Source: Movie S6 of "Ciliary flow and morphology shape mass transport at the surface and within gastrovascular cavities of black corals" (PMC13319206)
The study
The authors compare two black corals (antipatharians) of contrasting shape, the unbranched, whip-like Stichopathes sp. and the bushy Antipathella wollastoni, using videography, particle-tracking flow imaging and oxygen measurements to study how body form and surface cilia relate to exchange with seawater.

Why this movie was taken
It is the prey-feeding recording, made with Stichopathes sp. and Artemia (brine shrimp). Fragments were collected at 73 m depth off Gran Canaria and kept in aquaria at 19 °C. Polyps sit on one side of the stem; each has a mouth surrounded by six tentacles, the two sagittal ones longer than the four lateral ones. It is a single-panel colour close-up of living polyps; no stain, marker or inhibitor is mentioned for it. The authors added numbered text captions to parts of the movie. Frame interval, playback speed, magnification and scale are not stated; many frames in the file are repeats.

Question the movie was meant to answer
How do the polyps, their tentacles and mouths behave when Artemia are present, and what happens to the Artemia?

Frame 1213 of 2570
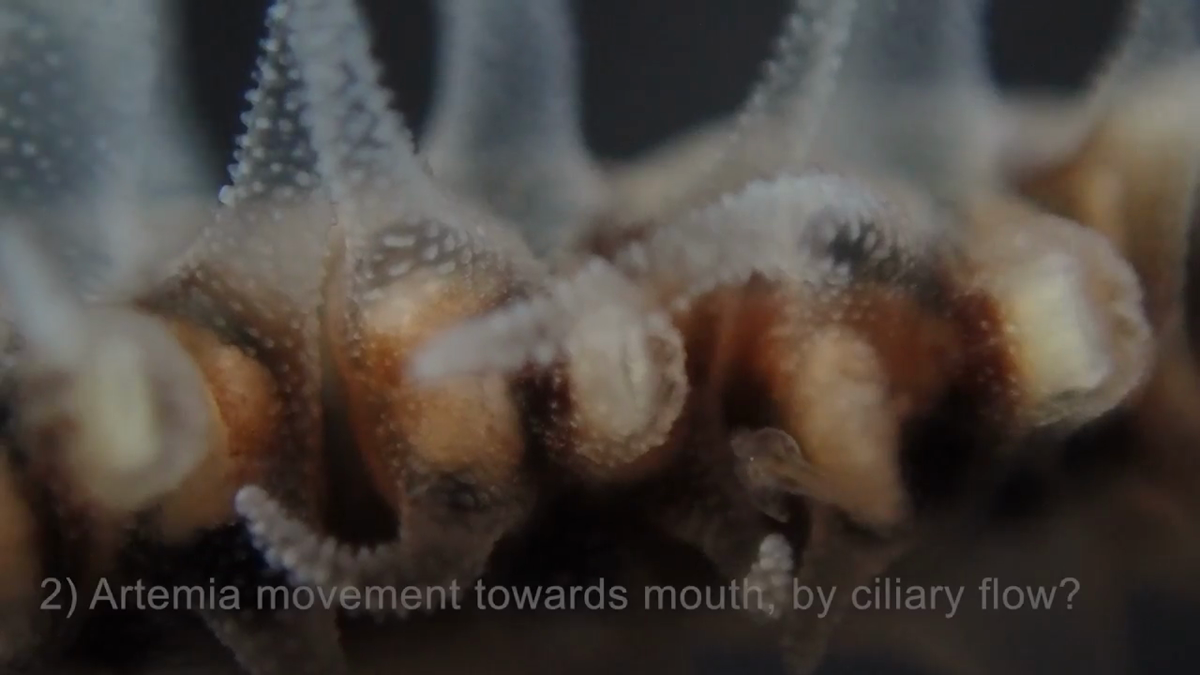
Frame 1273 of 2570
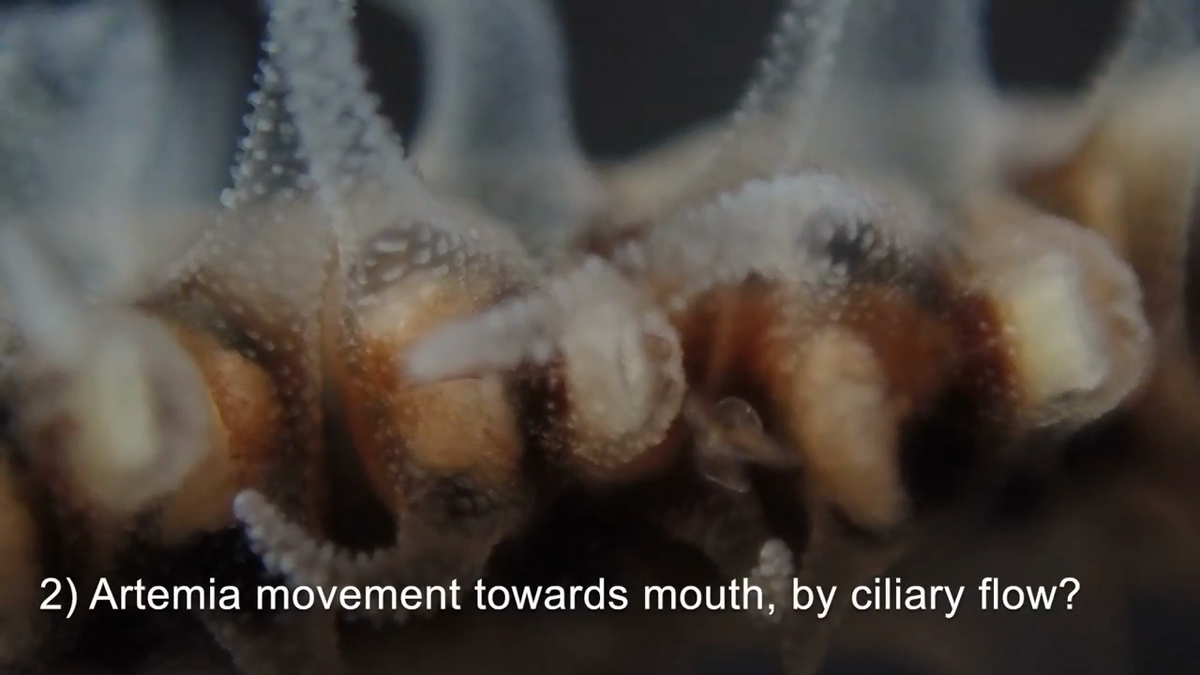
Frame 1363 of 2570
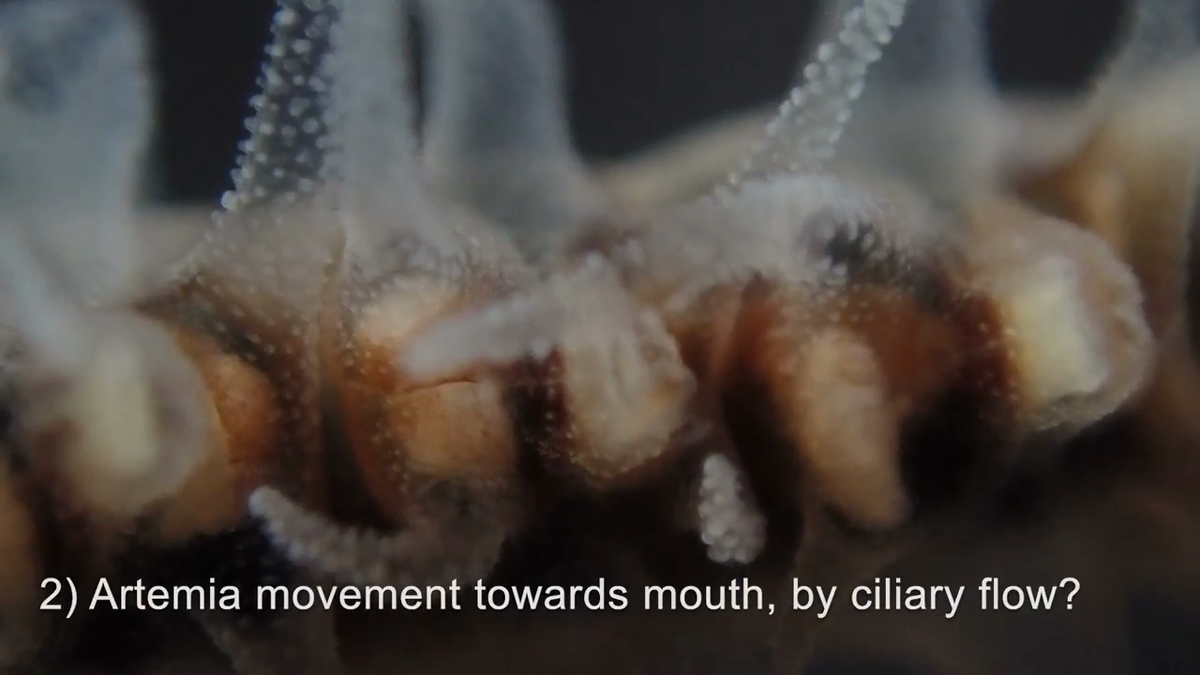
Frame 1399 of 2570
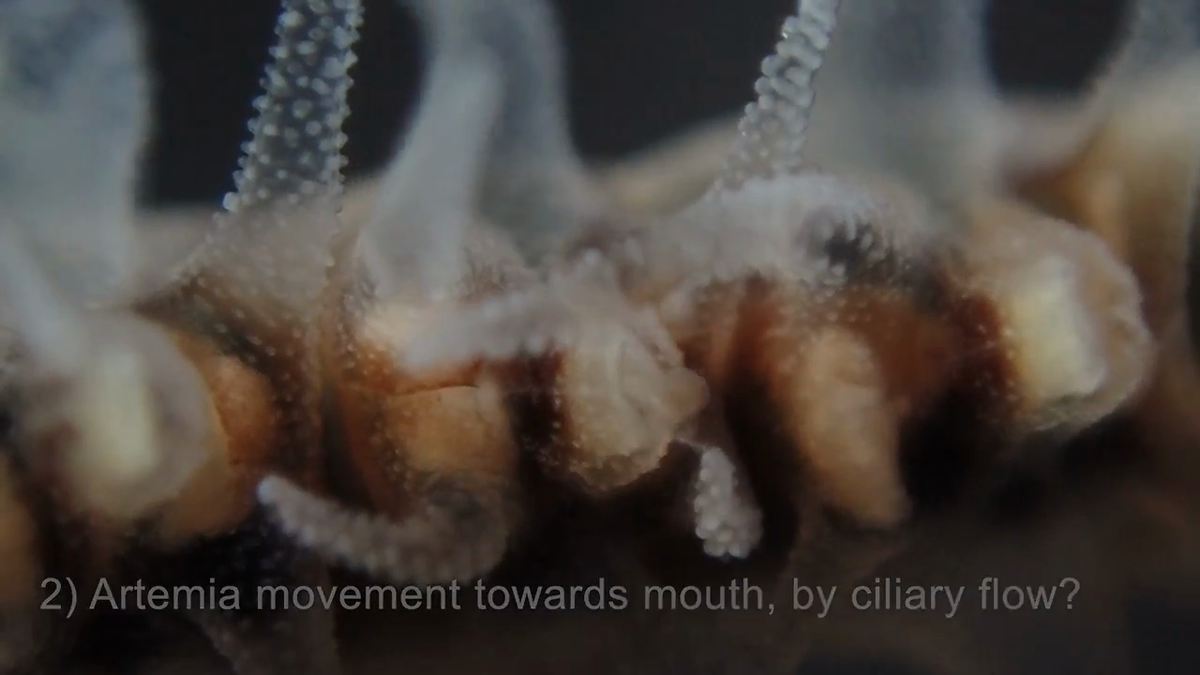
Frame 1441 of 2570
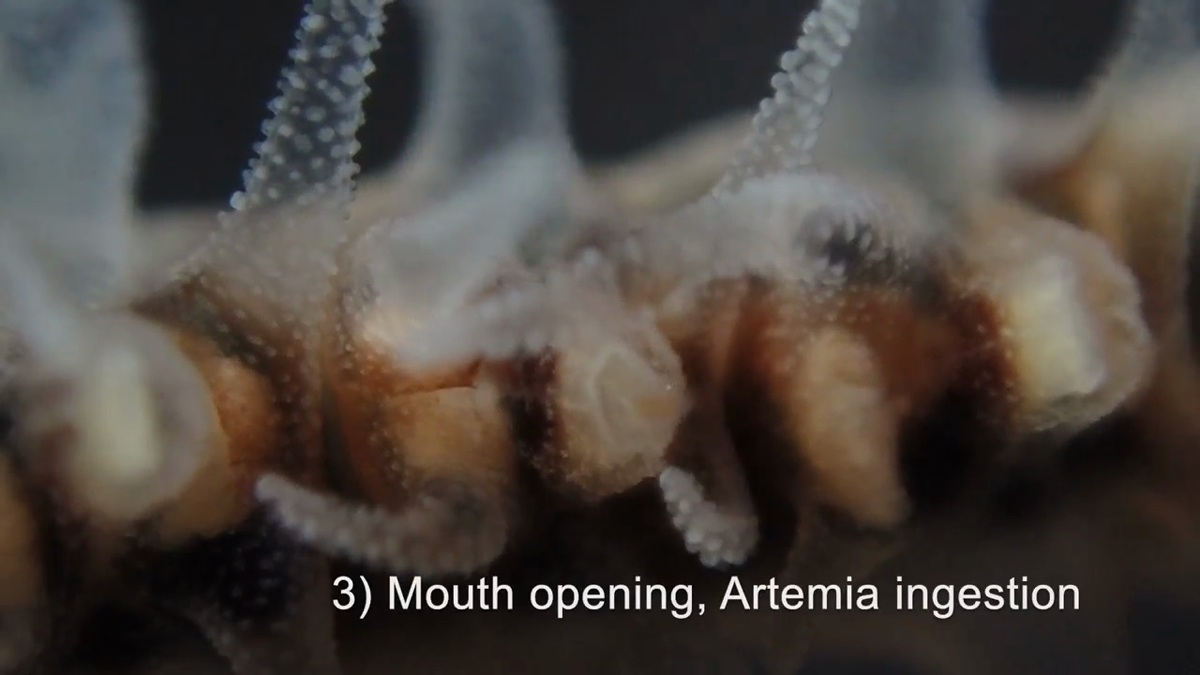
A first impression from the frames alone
A second wave of tentacle movement when prey reaches the oral cone. Seen: between 1321 and 1363 the prey settles on the cone and the sunken catching tentacle rises. Over 1321-1399 an upper tentacle near the prey side comes up with clear bumps, and the upper tentacle on the opposite side of the cone folds forward. The notes treat these as separate, partly spontaneous events. Inference: contact with the lip may trigger a polyp-wide tentacle response, distinct from the first local response at capture. A camera shift, focus change or edit in this interval could exaggerate the synchrony.

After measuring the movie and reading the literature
Black coral tentacles react twice during one meal
In the one filmed meal of a black coral, tentacles that had slowly relaxed after catching a brine shrimp moved again just after the shrimp lay flat on the mouth cone, but they had also moved together at capture, and a single meal cannot show that contact with the mouth was the cause.

The tests that would establish a cause cannot be run: there is one seating event, in one polyp, in one edited movie, and no stimulus control. Real time is unknown because the playback rate is not stated.

A black coral polyp must bring a caught shrimp to a mouth raised on a cone. The first reader proposed that arrival at the cone starts a polyp-wide tentacle response, distinct from a local one at capture. The movement is confirmed; the local-versus-polyp-wide contrast is not, and the cause stays open.

The movement is real. During 1321-1399 the reference cone drifts less than a pixel and static tissue keeps its sharpness, while the right upper tentacle comes into sharp focus. There is no cut.

The shrimp abuts the cone margin, in projection, at about 1271-1281, rotates at 1311-1316 and lies flat by 1321-1331. The cone moves at 1316. The catching tentacle starts at 1321 and, with the right upper tentacle, jumps at 1331. The lower-left tentacle follows at 1336-1341 and the left upper tentacle at 1351. The last folds inward, which it did not do at capture. Seating rather than first touch fits this timing, in 1 of 1 event.

At capture the right upper tentacle, holding no visible prey, moved at 146-151, before the catching tentacle shortened strongly at 171-201; the left upper tentacle moved at 151-181. So several tentacles respond twice, separated by slow relaxation.

Several measurements go against a lip trigger. Only 1 of 6 separated right-tentacle bouts follows seating and 1 follows capture; four have no identified trigger. Contractions continue at 1466 and 1551. Background motion at far left rises at 1316 and 1331, alongside the response, and the earlier background event at 1201-1211 came with slight motion of the left upper tentacle. Upper tips leave the frame. Against chance, a right bout begins within 15 frames of a random time with probability 0.03-0.04, but that window was chosen afterwards. I retract the claimed jerk of the neighbour at 1356: it was a region overlap.

I still favour re-excitation of a feeding response, at about 45%. Three other movies contain no feeding. The legend lists four steps without tentacle timing, and the passages read cite the movie only for large prey. Ordered feeding steps are known in Cladonema, and inward bending of many tentacles is, from memory, classic in Hydra and anemones. What remains is a single black-coral instance and a modest lead about seating, to be tested with many feedings, inert beads and prey extract.

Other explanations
(a) Spontaneous or continuing bouts that happen to coincide with seating (about 25%). For: bouts at 831, 1836 and 2061 without known trigger. Against: those are small (a check trace), whereas 1331 recruits several tentacles.
(b) Prey movement or unloading of the catching tentacle (about 12%). For: prey rotates at 1311-1316. Against: by 1261 prey is visibly separate from the bumpy tip, though an unseen thread or mucus link is not excluded.
(c) A shared external disturbance or another Artemia touching tips above the frame (about 13%). For: upper tips are out of view; far-left background moves at 1201-1300 and again at 1316-1331. A disturbance at 1201-1211 was accompanied by small motion of the left upper tentacle (2.7x at 1211), so it is not a clean negative; the right upper reached only 1.9x and the catching region 1.6x. Against: that much larger background event (15.4x) did not evoke the wave.
(d) Passive pulling (about 5%). Against: tissue at the bases moves 1-3 px while the tentacle swings far.
(e) Camera or focus artefact: excluded as main cause.

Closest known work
Nearest opened: PMC11985073 (Cladonema feeding; passages read). Same: brine-shrimp capture, tentacle contraction, bending, manubrium orienting, ingestion in ordered steps. Differs: hydrozoan medusa, and the steps read concern the prey-holding tentacle. LEFT AS NEW: in one black-coral polyp, tentacles not seen to hold prey move at capture and again near seating.
PMC3797082 (Hydra allatotropin; passages read): hypostome extrusion with Artemia; no tentacle onsets in the passages read.
PMC7287070 (Euphyllia GLWamide contraction; opening seen only): contraction, not feeding.
From memory, not opened: Hydra 'tentacle concert' and anemone feeding responses with many tentacles bending inward; black-coral feeding work (Lewis; Goldberg & Taylor; Rakka 2020, cited in the peer review file). These may already cover this.

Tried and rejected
Drift, cuts and refocus as the cause at 1321-1399. Passive traction by optical flow. Local-only capture response. Neighbour tentacle jerk at 1356: a region overlap, retracted. Clean-negative status of the 1201-1211 event: withdrawn, the left upper tentacle moved slightly. Lower-left onsets at 126 and 1211 discarded in a check because the caption fades in there; a caption-free region gives 166 and 1336-1341. The detector in a check found no catching-tentacle onset; its top edge was tracked instead. Circular shifts: right-left correlation 0.61, reached by none of the shifts; right-catching 0.28, reached by 3%; two shared bouts dominate this, so it is only suggestive. Ten literature searches gave no readable black-coral tentacle-timing study.

